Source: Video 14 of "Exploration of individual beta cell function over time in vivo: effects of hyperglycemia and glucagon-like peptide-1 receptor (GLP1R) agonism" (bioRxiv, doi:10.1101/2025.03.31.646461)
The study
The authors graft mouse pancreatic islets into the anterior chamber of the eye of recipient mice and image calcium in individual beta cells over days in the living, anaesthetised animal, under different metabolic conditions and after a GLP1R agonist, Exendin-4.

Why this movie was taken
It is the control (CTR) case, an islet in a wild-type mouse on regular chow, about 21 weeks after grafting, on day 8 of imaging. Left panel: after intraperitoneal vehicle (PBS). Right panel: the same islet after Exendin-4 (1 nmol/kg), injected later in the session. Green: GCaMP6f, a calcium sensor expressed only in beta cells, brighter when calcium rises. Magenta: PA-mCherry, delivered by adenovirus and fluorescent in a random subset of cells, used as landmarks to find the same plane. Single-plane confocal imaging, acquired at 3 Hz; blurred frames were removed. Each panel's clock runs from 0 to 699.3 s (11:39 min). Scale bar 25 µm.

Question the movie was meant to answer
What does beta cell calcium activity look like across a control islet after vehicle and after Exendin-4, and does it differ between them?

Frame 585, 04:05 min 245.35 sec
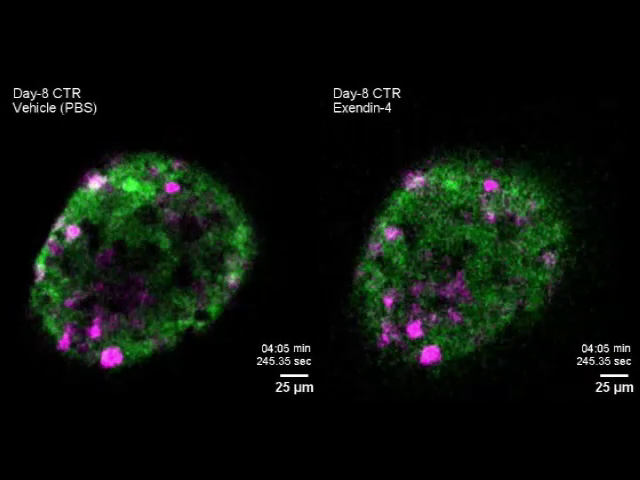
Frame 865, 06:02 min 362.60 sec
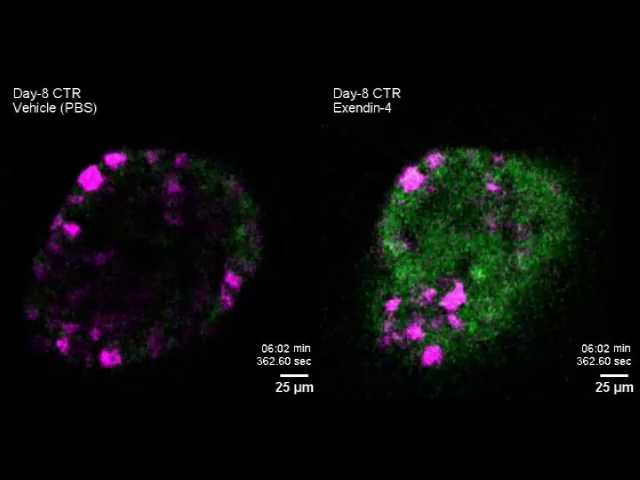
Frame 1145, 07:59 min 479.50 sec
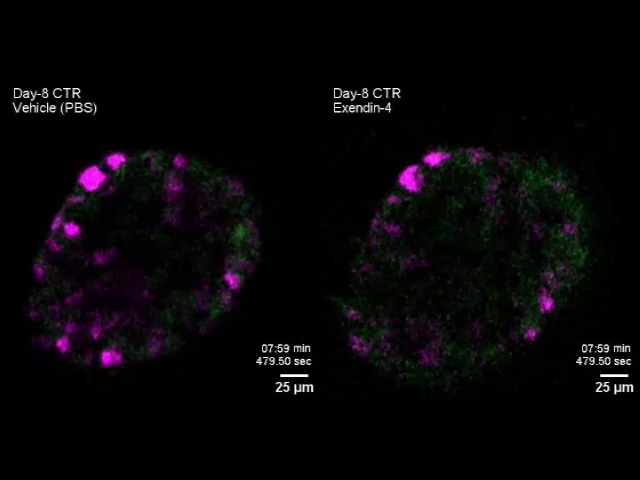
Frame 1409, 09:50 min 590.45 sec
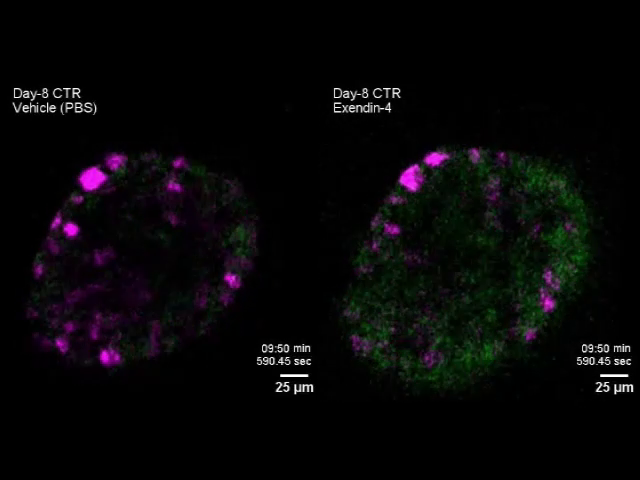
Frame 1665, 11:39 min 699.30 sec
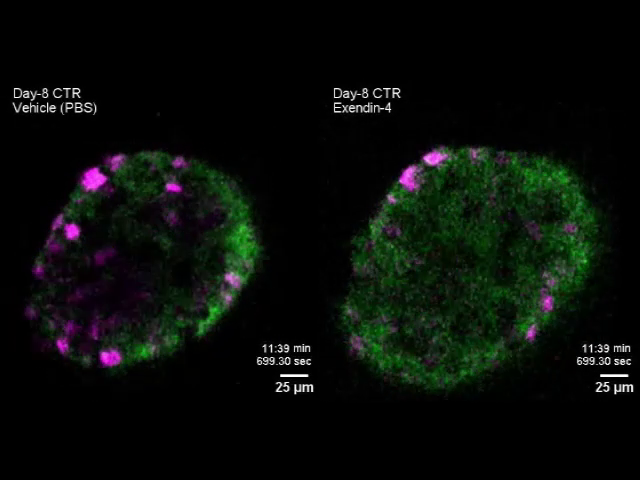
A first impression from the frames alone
One long calcium rise splits the islet: the right half stays active while the other half goes quiet, then the whole section re-fires. Seen: at 519 s (frame 1237) GCaMP6f is high across the right third to half of the section and low in the core and upper left, with a fairly steep boundary between them. PA-mCherry landmarks are all present around the rim, so loss of focus on one side is unlikely. Per the notes, the whole section brightens again afterwards and the event lasts about 27 s against a typical 10 s. Smaller asymmetries appear at 300 s (right and lower side brighter, frame 714) and 618 s (upper part brighter, lower core dark, frame 1474). Known: connexin 36 coupling normally makes cells repolarise nearly together. Inference: the islet may hold two or more subregions that can uncouple briefly, with a flank group bridging two pulses and re-igniting the rest. Raised cAMP could favour this by making the flank slow to repolarise. Nothing comparable is visible in the vehicle frames shown.

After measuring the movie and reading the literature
Islet part switches off, then is re-lit
In one grafted mouse islet, a calcium pulse after Exendin-4 switched off over much of the section but not along the right edge, and within about five seconds the dark part lit up again starting beside that edge; a similar, weaker event occurs in the same islet eight days earlier without the drug.

Beta cells are electrically coupled and normally fire calcium pulses nearly together. The reader reported a pulse after Exendin-4 in which the right side stayed active while the rest went quiet and then fired again.

Tests first. Three tests of a wider story failed or could not be run. Scoring all pulse ends, the right/lower-right flank was last in 11 of 25 Exendin-4 pulses, 6 of 21 vehicle, 5 of 17 on day 1 and 11 of 17 on day 7; only day 7 differs from random with the flank last. So I withdraw the idea of a flank that is habitually last. Whether the flank causes the re-firing, and whether coupling changed, cannot be tested without perturbation or fast volumes.

The event itself is real. The imaged depth moves, so I compared frames only with others showing the same PA-mCherry landmark pattern. At 515-519 s the flank was at active level while top and left were at silent level; core was dark only in part of the frames. Raw green at frame 1237, flank/upper left, was 72/19, against 52/46 in matched active and 21/17 in matched silent frames. The flank stayed active 31.5 s against a median of 11.5 s, and upper left made two pulses. Activity returned first in bands next to the flank, but lower left also rose early.

It is not peculiar to the drug. Vehicle shows a clear split at 93-96 s, without re-lighting. On day 0, with no injection, the same islet shows a weaker version: from 424 to 432 s the right stays active while bottom, left and core fall, then all relight. That makes 2 events, 1 clear and 1 weaker, in one islet. I found none in videos 6, 7 or 15; video 18 could not test it.

The best account is an ordinary, staggered switch-off that occasionally stops halfway and is followed by re-firing, probably but not provably from the active part (0.5). The main rival is an independent second start, out of plane, at lower left, or from the usual top-first start site (0.35). Transient uncoupling is possible but not needed.

The paper describes neither event. Both are plotted unremarked: Fig. 3B-C carries a ragged wide peak and broad band, and Fig. 2D-E the stepped day-0 plateau. The nearest paper opened, PMC11820133, reports peripheral cells that depolarise and repolarise first or last in isolated islets, with a changeable axis. What remains is the incomplete switch-off with re-lighting in vivo; the search covered abstracts and selected passages only.

Decisive test: fast volumetric imaging in many islets, counting incomplete switch-offs and what fires next, with and without Exendin-4.

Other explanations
1. Focus or tilt: matched frames of the same plane have both sides bright, split holds in two depth classes. 0.04.
2. Second pulse starts independently (out of plane, or lower left, 0.72 at 1240 when the far band is 0.19; a lower-left hotspot leads separately at 692-699 s) and merely meets the active flank. On day 0 the top relights early, which also fits the usual top-first onset. Not excluded. 0.35.
3. Brief loss of gap-junction coupling between fixed subregions: a sustained border is for it; varying switch-off directions and common rises before and after speak against fixed regions. Coupling was not measured. 0.1.
4. Exendin-4/cAMP slows flank repolarisation: against, flank median duration 11.5 s with drug and 15.1 s with vehicle, a vehicle split and an undrugged day-0 event. 0.07. One event per session cannot exclude a change in frequency.

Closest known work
Nearest, opened (passages): PMC11820133, 3D light-sheet of isolated mouse islets: early cells depolarise and repolarise first, late cells last, both peripheral; wave axis can change. Same: regional, peripheral order and variable axis. New here: in vivo, a switch-off that stops halfway and is followed by re-lighting, in 2 events.
PMC10826511 (opened, passages): Exendin-4 in mouse slices, local versus larger coordinated waves, faster recruitment; cites Exendin-4 linking human islet subregions. No split-and-relight event in passages seen.
PMC10494243 (opened, passages): forskolin raises frequency and active time; network subcompartments. Its 'deactivation' follows glucose removal.
PMC5743929 (opened, passages): local and global waves set by metabolism and coupling; about spread, not incomplete switch-off.
PMC10027448, PMC6624746, PMC10803032: seen in search lists only.

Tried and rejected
Habitually last-off flank: dropped after scoring all pulse ends; my earlier support came from selected coherent splits, and a flank-minus-upper-left delay was mixed (Exendin-4 16 later/8 earlier, day 7 17/3, vehicle 10/12). Exendin-4 specificity: dropped. Fixed subregions: not supported. Per-tile delays: reproducibility about 0.2, too noisy. Video 18: timing near-zero reproducible. Whole-panel intensity cannot separate focus from calcium. Part of a check failed on a code error and was rerun in a check.

